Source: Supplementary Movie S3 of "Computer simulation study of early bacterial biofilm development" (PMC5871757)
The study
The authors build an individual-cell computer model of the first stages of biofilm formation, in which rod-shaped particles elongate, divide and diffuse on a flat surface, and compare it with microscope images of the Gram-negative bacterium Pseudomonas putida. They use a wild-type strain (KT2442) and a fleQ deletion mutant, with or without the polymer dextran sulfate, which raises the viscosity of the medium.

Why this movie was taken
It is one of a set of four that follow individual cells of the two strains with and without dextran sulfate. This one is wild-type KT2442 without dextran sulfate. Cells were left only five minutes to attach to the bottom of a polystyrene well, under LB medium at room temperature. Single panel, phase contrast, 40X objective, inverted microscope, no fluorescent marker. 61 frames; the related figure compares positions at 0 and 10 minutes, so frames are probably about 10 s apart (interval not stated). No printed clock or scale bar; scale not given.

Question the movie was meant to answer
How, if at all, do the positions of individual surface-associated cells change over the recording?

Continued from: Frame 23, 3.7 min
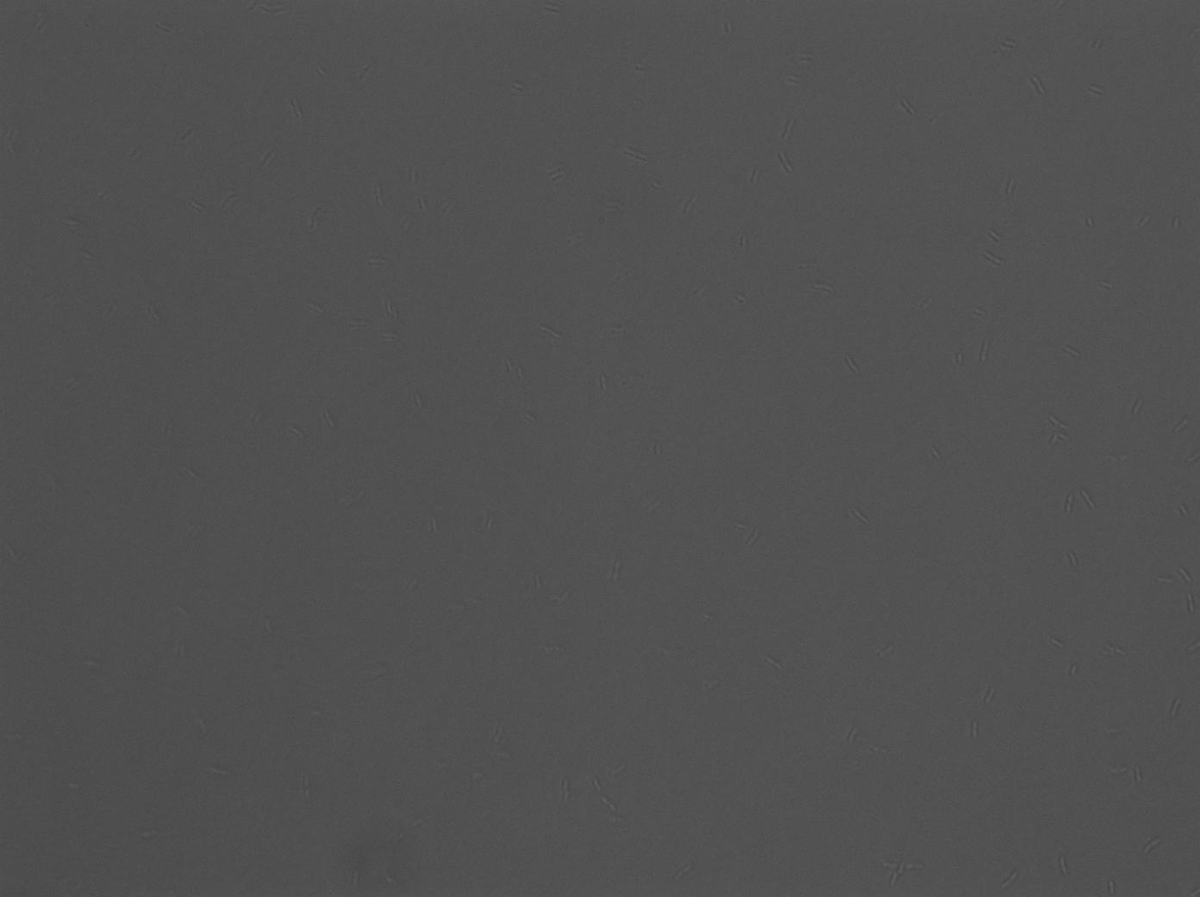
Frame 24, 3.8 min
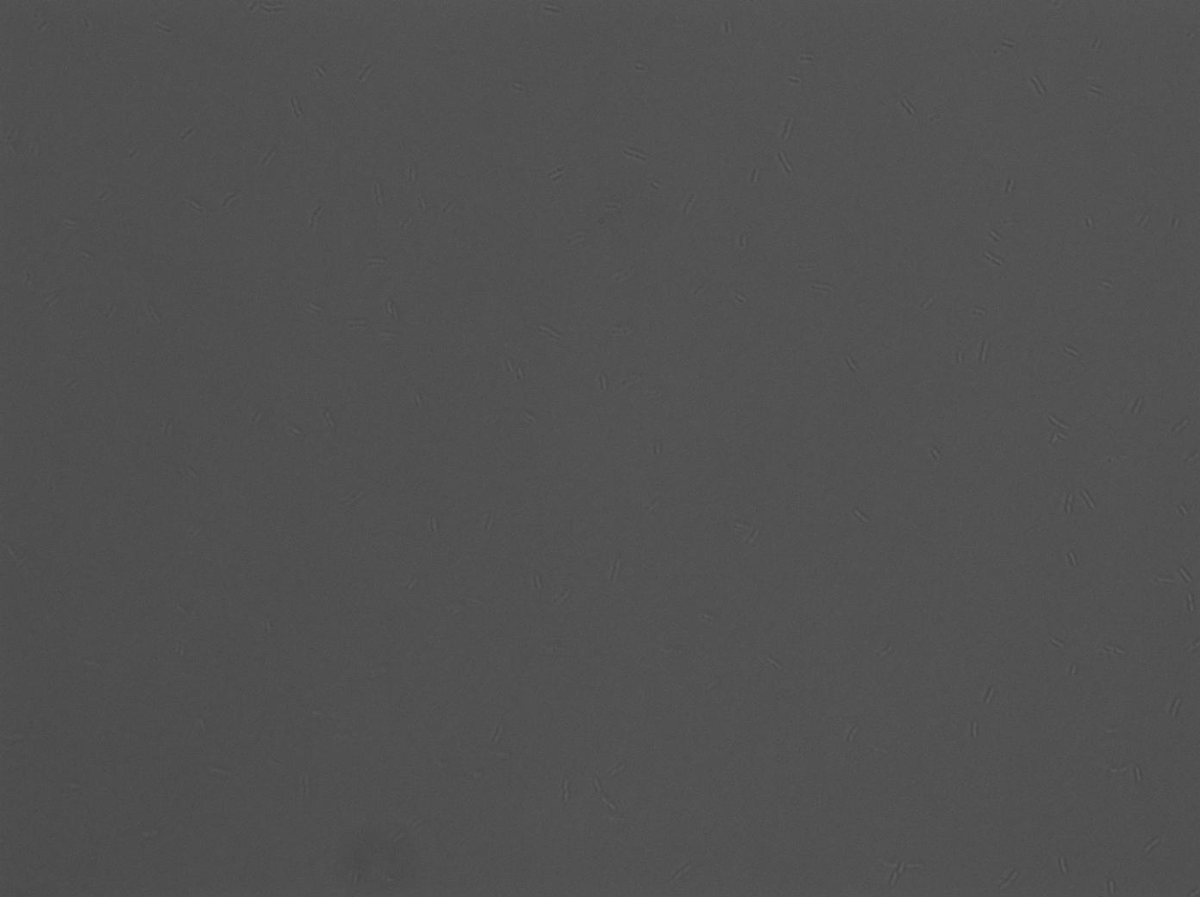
The founding *P. putida* cells did not visibly rearrange over these roughly 10 seconds. The rods that can be matched on the right side keep their places and angles: the isolated short and long cells, the V-shaped pair, and the crowded group just above it. Members of these close groups neither slide nor swing against each other, so each still appears bound to the plastic in its own right, probably through LapA.

One slanted rod left of centre, barely visible before, now reads clearly. It is not a new arrival: the slanted rods there occupy sites filled from the start, and several of similar slant sharpened at the same time, as expected from the orientation-dependent contrast noted at 3.7 min. No swimming, departure or completed division is clear, and growth in 10 seconds would be too small to detect.

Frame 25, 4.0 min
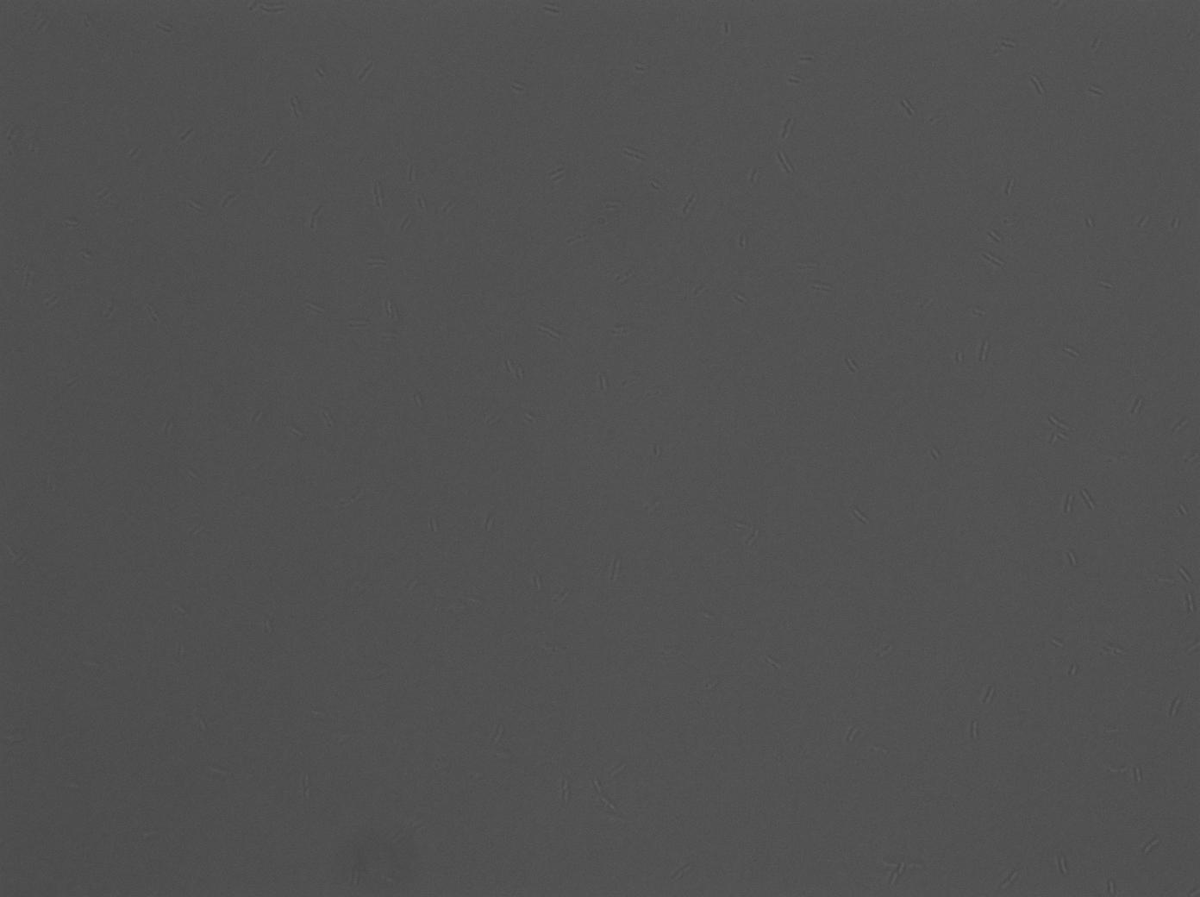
The founding *P. putida* cells did not visibly rearrange over these roughly 10 seconds, so the hold now reaches about four minutes. On the right side, the lone short and long rods, the V-shaped pair and the crowded group above it all keep their places, angles and spacing. The cells show neither independent wandering nor a shared drift, so any slow flow in the well is too weak to drag them. They also show no crawling of the kind that retracting type IV pili drive in some other pseudomonads, though 10 seconds is short for detecting it. Stable adhesion, probably through LapA, still fits best.

On the left, some rods sharpen at sites where they were faint, while others there and along the bottom fade. This mixed change fits the focus-related contrast shifts already described, so no arrival or departure can be counted. No pivoting, swimming or completed division is clear.

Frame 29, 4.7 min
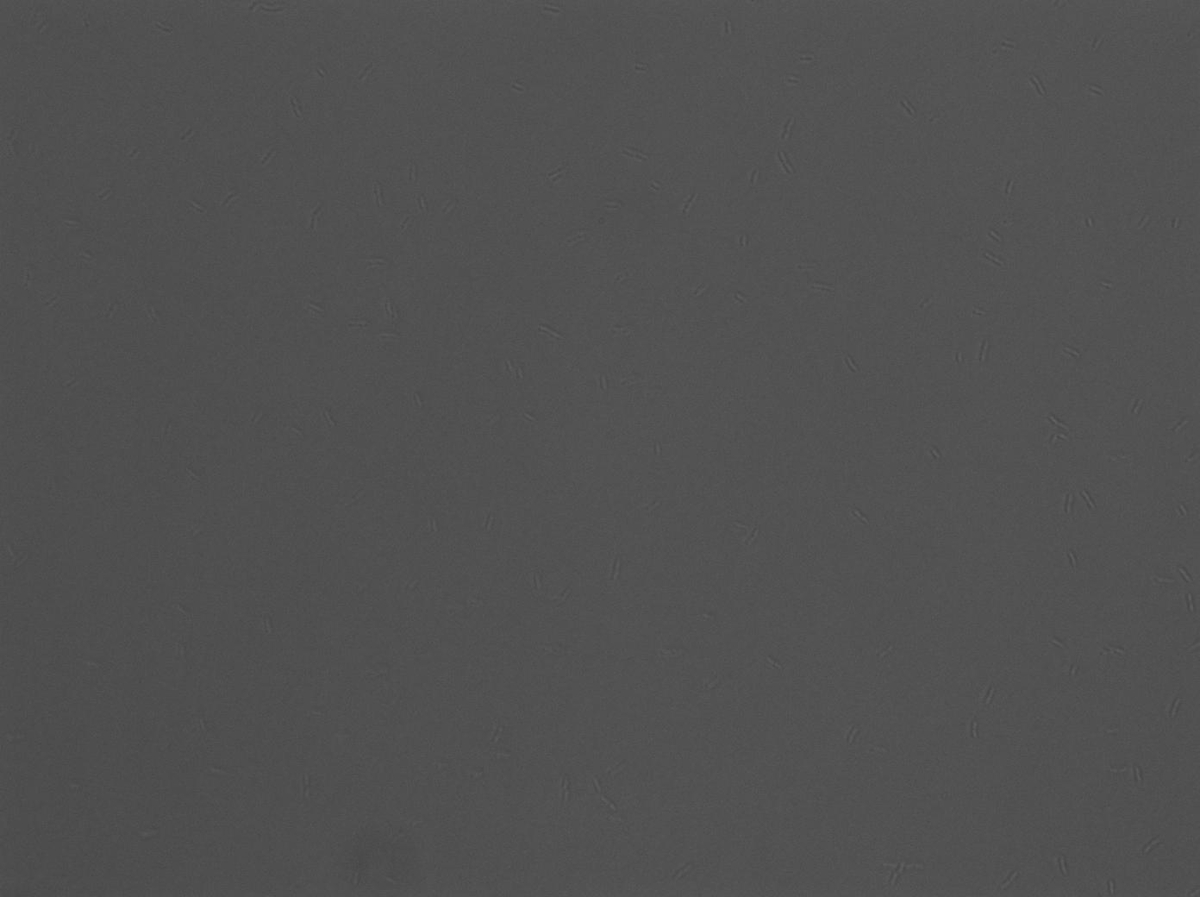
The founding *P. putida* cells stay locked to the plastic over these 40 seconds, so the hold now reaches about 4.7 minutes. Right of centre, the lone short and long rods, the small cluster, the V-shaped pair and the crowded group above it all keep their angles and spacing. No cell creeps away from its neighbours, so contact at several points, probably through LapA, still fits best.

The cells are also growing in LB while they hold. Averaged over many rods, length increases by roughly 2 percent per minute at this stage, with no matching change in width, so each gains only one or two percent in 40 seconds. The middle of each rod stays put, so the cell extends to both sides of a fixed centre. Paired rods have not moved apart, and no completed division is clear.

A few faint rods now show at the lower left while others at the upper left edge and along the bottom have faded. All are at occupied sites, so these are focus changes and not arrivals or departures.

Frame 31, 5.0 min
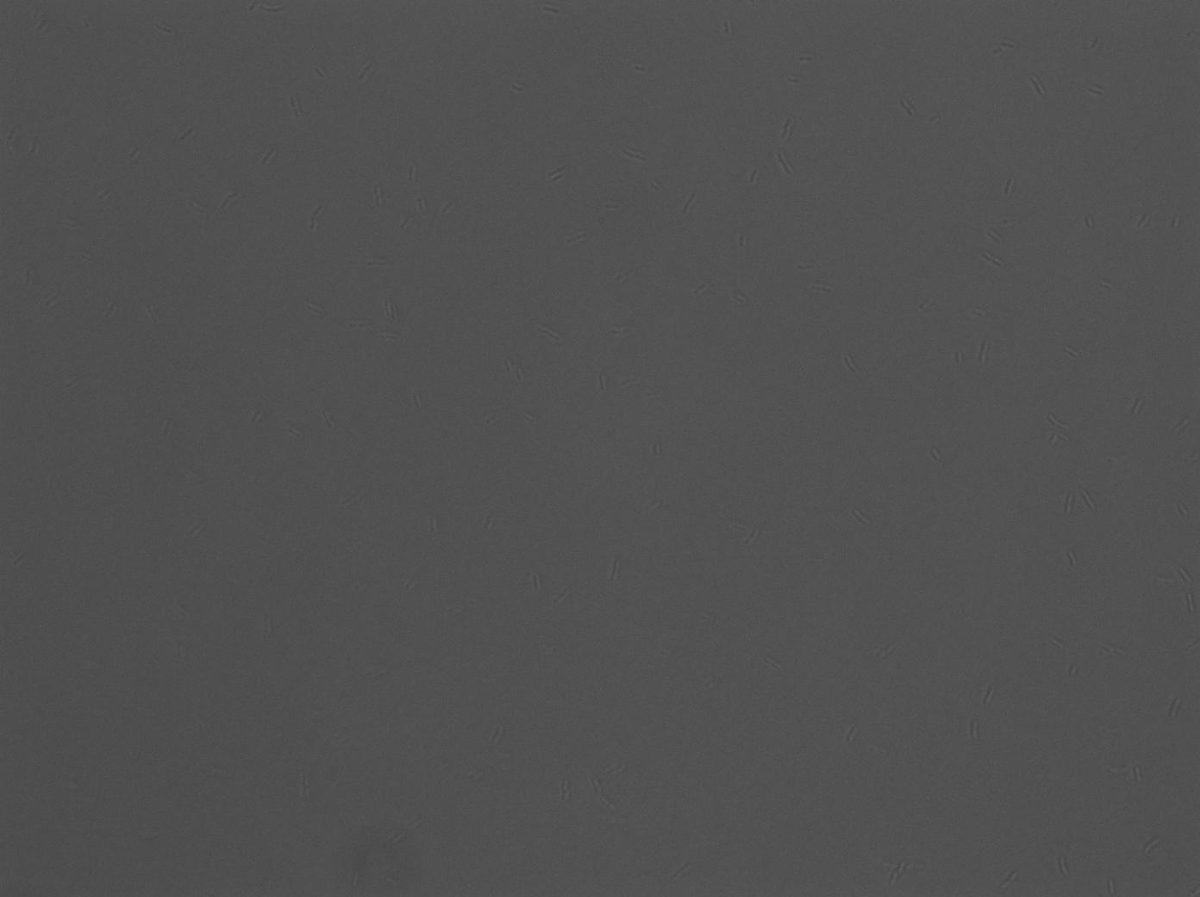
The founding *P. putida* cells did not visibly rearrange over these roughly 20 seconds, so the hold now reaches about five minutes, probably half the recording. In the right half of the field, the lone short and long rods, the V-shaped pair and the crowded group above it all keep their places, angles and spacing. Release, if it happens, must be rare among the cells that can be followed, which suggests most were already past easily reversible contact when filming began. LapA remains the likely holdfast, though it is not seen directly.

One slanted rod at the lower right looks longer than at 4.7 min, but growth could not lengthen it that much in seconds; more of its outline has probably come into focus. Slanted rods likewise sharpen across the upper left while others fade along the lower left, so no arrival or departure can be counted. No pivoting, swimming or division is clear.

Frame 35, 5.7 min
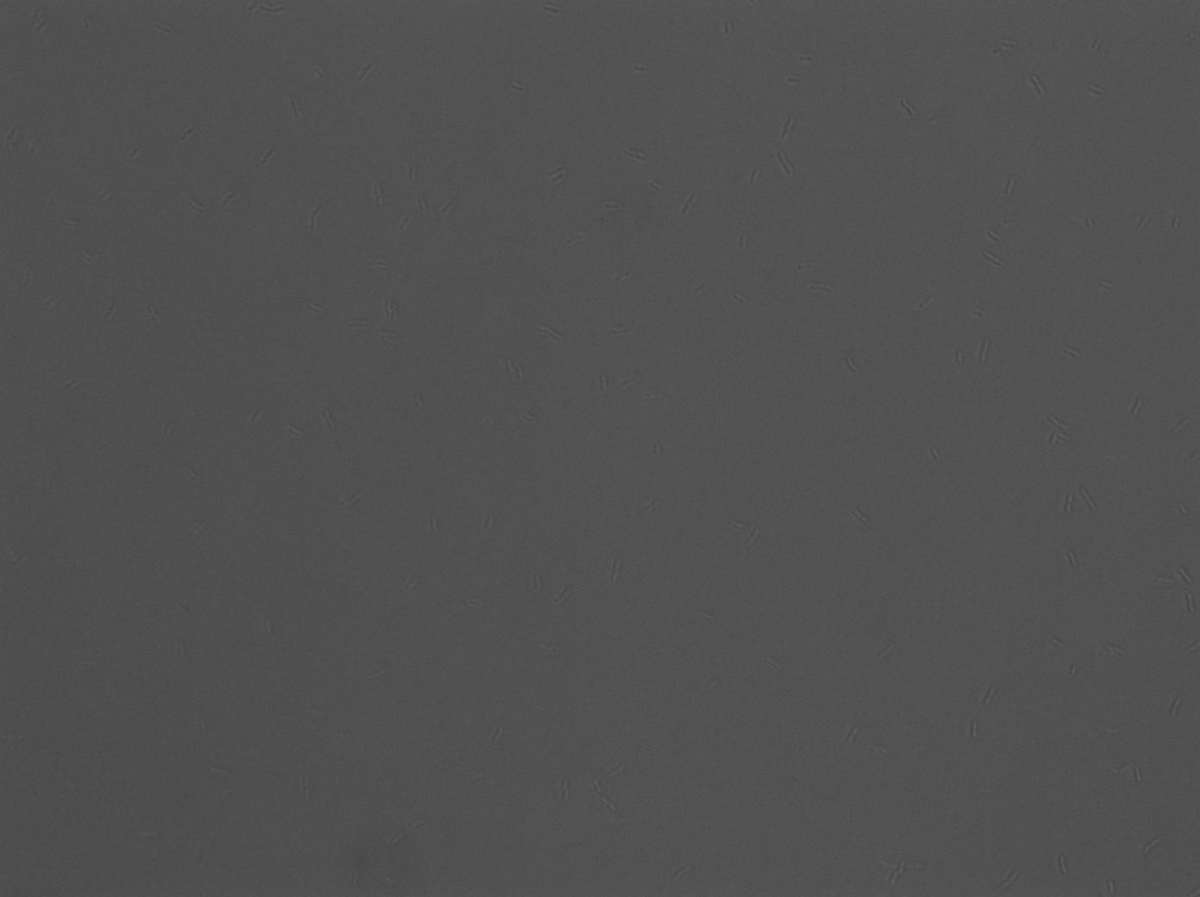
The founding *P. putida* cells remain fixed through these 40 seconds, taking the hold to about 5.7 minutes. Right of centre, the lone short and long rods, the angled pair, the V-shaped pair and the crossed group above it keep their places and angles at each step. They do not swing out and come back, as a cell tethered at one pole probably would.

In other work, *P. putida* lets go when starvation lowers the messenger c-di-GMP, freeing the protease LapG to cut LapA from the cell surface. Cells in nutrient-rich LB probably have little cause to start that release, which would fit the lack of clear departures, although nonspecific sticking to plastic could also contribute.

Some rods at the upper left have sharpened while others left of centre have faded, again at fixed sites, so focus remains the better explanation. No swimming, arrival or division is clear.

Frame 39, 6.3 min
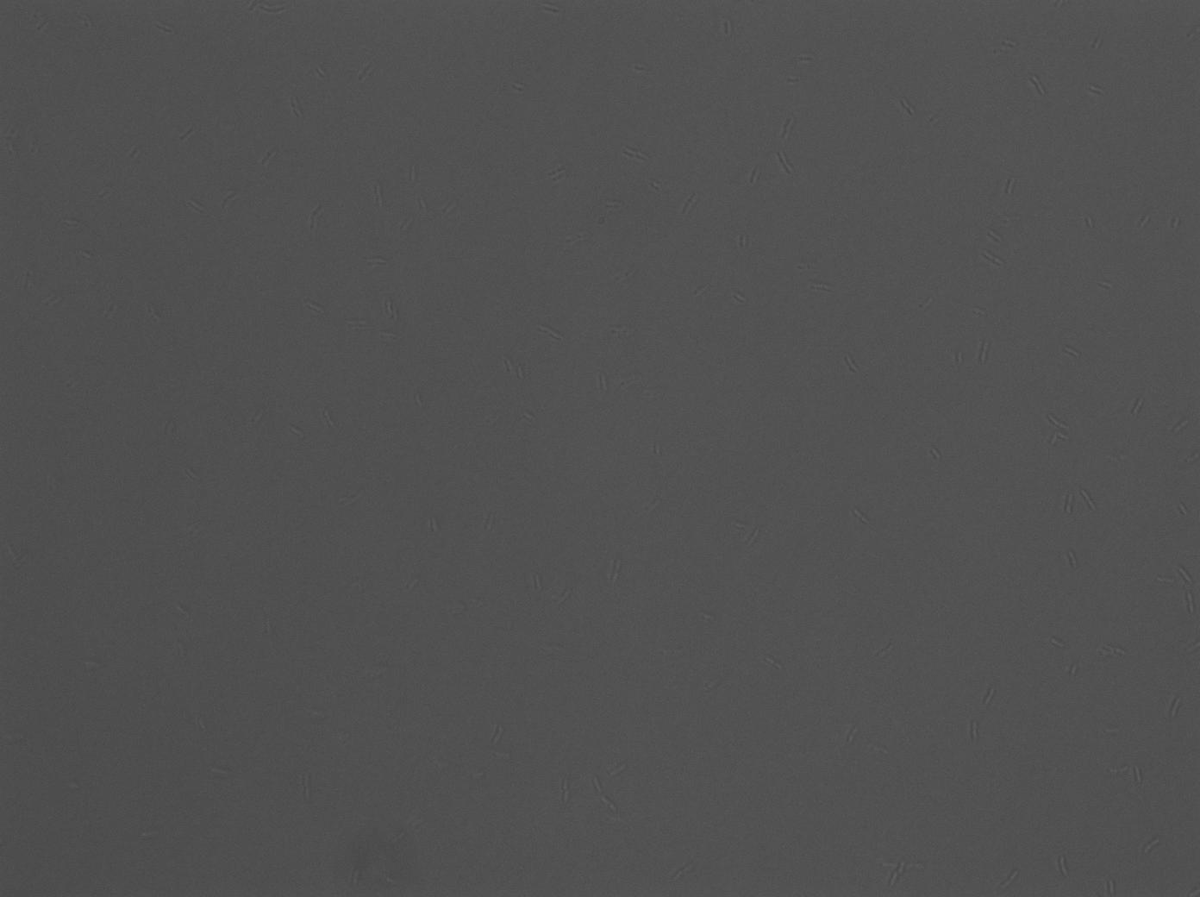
The founding *P. putida* cells lengthen in place while their positions stay fixed, so the hold now reaches about 6.3 minutes. Right of centre, the lone short and long rods, the angled pair and the neighbouring rods above them keep their places and angles throughout, as do the V-shaped pair and crossed group near the right edge. Compared with 3.5 min, rods are on average about 6 percent longer and no wider. The longest have gained about twice as much length as the shortest, as expected if the whole side wall grows and not if focus merely blurred the ends.

The long hold limits how mobile these cells can be. If the rods are 2–3 µm long and have moved less than about half a micrometre since the start, their surface diffusion is probably at least a thousand times slower than that of a free rod in this medium. That fits firm adhesion, probably through LapA, rather than loose hovering near the plastic. New clusters would then have to come mainly from growth and division in place.

Rods still fade or sharpen at fixed sites as focus shifts. A small round body shows at the lower left for a single frame near 6.0 min and does not settle; it could be a suspended cell or a particle.

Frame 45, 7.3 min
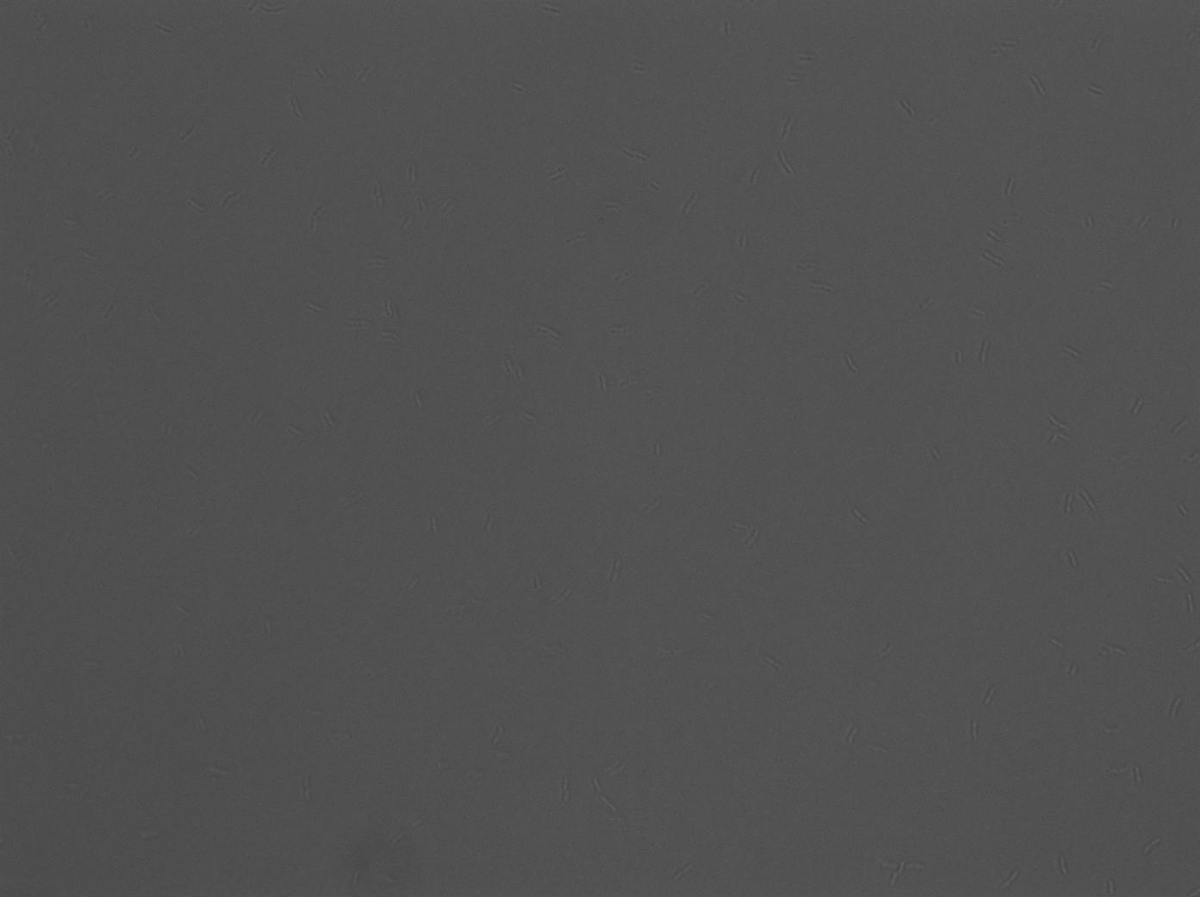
The founding *P. putida* cells did not visibly rearrange over this minute, so the hold now reaches about 7.3 minutes. Near the right edge, the V-shaped pair, the crossed group above it and the nearby lone short and long rods keep their places, angles and spacing at every step. No rod there swings away and returns, so adhesion at several points, probably through LapA, still fits best.

No new cell settles. Settlement from the liquid therefore seems slow compared with the first five minutes, perhaps because few swimmers remain near the plastic, although whether loose cells were rinsed away is not stated. A few small round bodies do show on the left for a frame or so each and then vanish; they are probably suspended just above the surface, but whether they are cells or particles is unclear.

In the small group at the bottom, near the middle, one slanted arm has nearly faded while its neighbours stay put and now read as one bent line. Orientation-dependent focus contrast explains this better than a departure or two cells joining. No completed division is clear.

